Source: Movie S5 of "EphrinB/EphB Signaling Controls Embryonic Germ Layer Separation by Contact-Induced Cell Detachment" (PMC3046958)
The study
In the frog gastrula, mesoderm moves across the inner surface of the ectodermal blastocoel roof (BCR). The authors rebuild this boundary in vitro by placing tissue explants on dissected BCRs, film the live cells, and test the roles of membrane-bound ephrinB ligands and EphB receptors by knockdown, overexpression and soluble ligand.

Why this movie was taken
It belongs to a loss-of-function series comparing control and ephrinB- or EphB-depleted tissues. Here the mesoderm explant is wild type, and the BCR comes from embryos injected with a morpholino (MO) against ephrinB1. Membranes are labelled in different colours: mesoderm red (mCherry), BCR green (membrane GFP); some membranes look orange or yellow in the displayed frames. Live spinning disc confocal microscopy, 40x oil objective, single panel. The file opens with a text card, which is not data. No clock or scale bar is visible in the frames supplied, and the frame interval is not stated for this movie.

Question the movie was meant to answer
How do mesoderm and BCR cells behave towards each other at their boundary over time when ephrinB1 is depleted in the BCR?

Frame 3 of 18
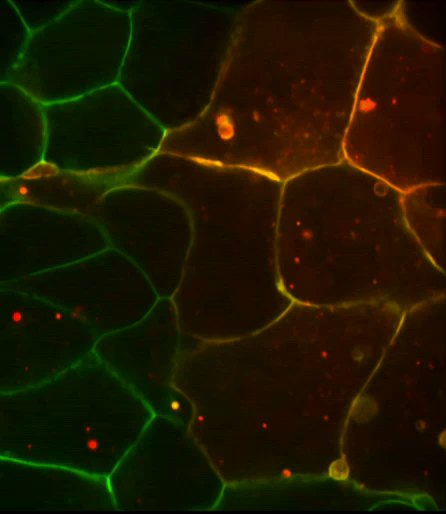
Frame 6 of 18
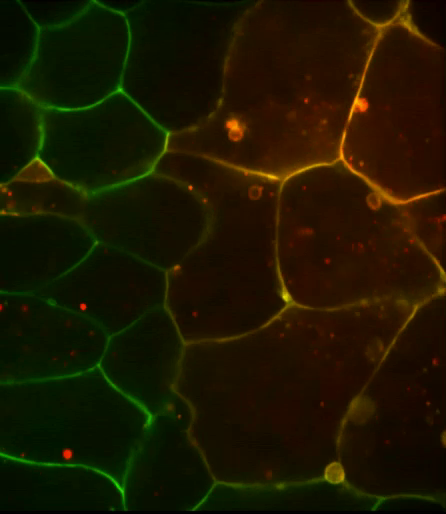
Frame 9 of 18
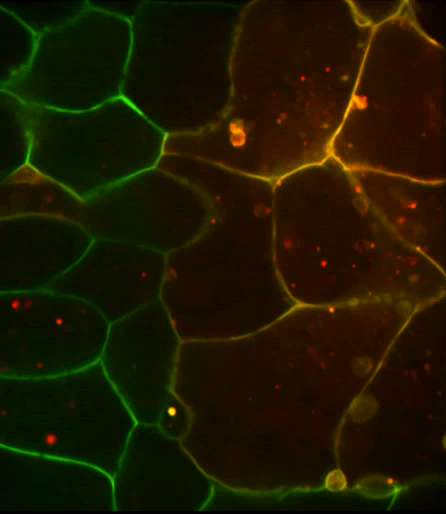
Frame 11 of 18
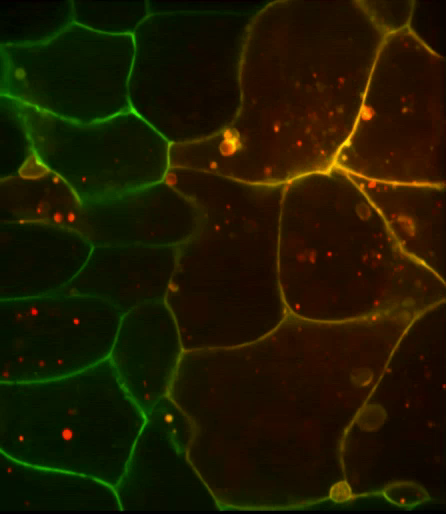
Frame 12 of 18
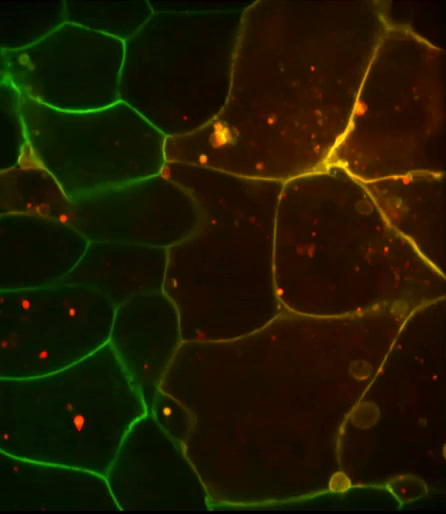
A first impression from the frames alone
One ephrinB1-depleted roof cell enters the mesoderm interface and is later expelled, restoring the original neighbours. Seen: a roof-roof junction collapses near frame 5 and the cell behind it gains mesodermal contact by frame 6, then enlarges it. It loses this contact from about frame 12 to 16, and the original two neighbours meet again in front of it while mesoderm stays attached. Inference: roof cells may intercalate reversibly along a persistent heterotypic contact under fluctuating junctional tension. A lasting boundary contact could therefore be made by a changing set of cells, so contact lifetime per cell pair and per tissue would differ.

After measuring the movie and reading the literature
A roof cell briefly joins the mesoderm border
In one focal plane of one film, a single frog roof cell lacking ephrinB1 came between two neighbours, touched the mesoderm for about ten frames, and then lost that touch while the border there stayed closed.

This rests on one cell in one film in one focal plane. No z-stack, myosin or cadherin signal or laser cut exists, so neither the cause nor contact above or below the plane could be tested.

The film shows frog mesoderm against blastocoel-roof tissue depleted of ephrinB1. Two roof neighbours, U and L, first meet in front of roof cell X and separate it from mesoderm. Their shared edge shrinks from 14 to about 6 pixels by frame 5. From frame 6, X touches mesoderm along a 37-pixel edge that reaches 58 pixels at frame 11 and falls to 24, 19 and 10 in frames 13 to 15. Frame 16 is close to a four-way point; in frames 17 and 18 U and L meet again (order supported by segmentation). Membrane colours agree: red/green 0.90-1.01 for X-mesoderm, 0.34-0.49 for U-L, nearer to roof-roof membranes.

The return is not a full restoration. As X leaves the border, the edge between L and the deeper cell Y is lost and X gains a new neighbour, Z. X stays in the roof, so 'expelled' is too strong.

The best reading is a neighbour exchange that reverses at the border while mesoderm remains attached. Reversible exchanges are well described in the fly notum (PMC5703647). Fluctuating tension is only inferred here.

Several measurements speak against a clean reversal in the plane. X's area falls by about a third, mesoderm membrane near the vertex is blurred in frames 15 to 18, and sharpness rises around frames 15 and 17, when contact is lost and U-L reappears. The U-L edge at frame 17 is also slightly redder than neighbouring roof-roof edges. The graded shortening from frame 11 to 16 and the unchanged topology through the frame-11 shift favour a real exchange. I give about 0.85 to the entry and 0.6 to entry and return together.

None of five other movies showed a clear out-and-back exchange; two of these were only sampled. In control Movie S3 one roof cell gains contact one way, on a border re-closing after detachment, to about 65 pixels by eye. Dependence on ephrinB1 is therefore unsupported.

The paper says cells in this film mix and keep stable contacts, counts detachments (Fig 4G), and shows intercalation with N17Rac (Fig 6F). I did not find this exchange in what I read. What is left is one new example of a known behaviour, at a border between two tissues.

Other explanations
1. Depth change of focus or of the cells, with neighbours differing with depth (scutoid-like). FOR: no z-stack, shrinking X area, blurred membrane in f15-18, sharpness steps at f14-15 and f16-17, depth-dependent neighbours known elsewhere (abstracts only). AGAINST: graded lengths from f11 to f16; no topology change at the f11 shift. Probability about 0.35, for the return step mainly.
2. Effect specific to ephrinB1 loss. FOR: control borders detach, so exchange on a closed border has less opportunity. AGAINST: one event; a control roof cell in S3 also gains mesoderm contact; the ephrinB2-MO film S4, also a closed border, shows none. Untested; about 0.1.
3. Passive drag of X by surrounding tissue rather than junction fluctuation. FOR: X-M1 and Y-L change together. AGAINST: nothing decisive. No force data; compatible with the best explanation and not separable from it.
4. Frame-shift, compression or display artefact alone. AGAINST: consistent topology and colour over 16 frames. Under 0.03.

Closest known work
PMC5703647 (passages opened), the nearest: fly notum; neighbour exchanges reverse, quartets go through several rounds, and lost junctions can reform with the original topology; linked to junction-length fluctuation and myosin II. Same: reversible T1. Differs: one tissue, many events, myosin data. Left as new here: one example on the roof side of a frog two-tissue border, with the mesoderm attached.
PMC3046958, source (passages and figures opened): same film, 'mix', stable contacts; Fig 6F intercalation with N17Rac. Differs: no reversal or roof-roof exchange described.
PMC5537356 (passages opened): frog ectoderm-mesoderm sorting; suggests contact tension within a tissue may be freer to fluctuate than near the border. Differs: no reversible exchange in the passages read.
PMC4172438 (passages opened): ephrin/Eph repulsion against cadherin adhesion; attach/detach cycles. Differs: no neighbour exchange in the passages read.
Abstracts only: PMC5589913 (reversals of junction contraction after Rab35 disruption), PMC6063940 and PMC8570695 (neighbours differ with depth).

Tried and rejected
Automatic segmentation as the primary measure: leaked in f4, f5, f10, f13-15, f17, f18; support only.
Exact return to the original arrangement: rejected; X gains Z and the Y-L contact is lost.
Frame shift at f11 as the cause: rejected; same topology in f10-12.
'No focus change at the exchanges': withdrawn on rechecking a check, because sharpness rises around f15 and f17.
Ephrin-specific reading: not supported. S6 (ectoderm on ectoderm) and S4 (ephrinB2 MO) show no clear gain and loss of border contact by a roof cell, though cells away from the border rearrange in S6.
Duration in minutes: not given, as no interval is stated for this film.

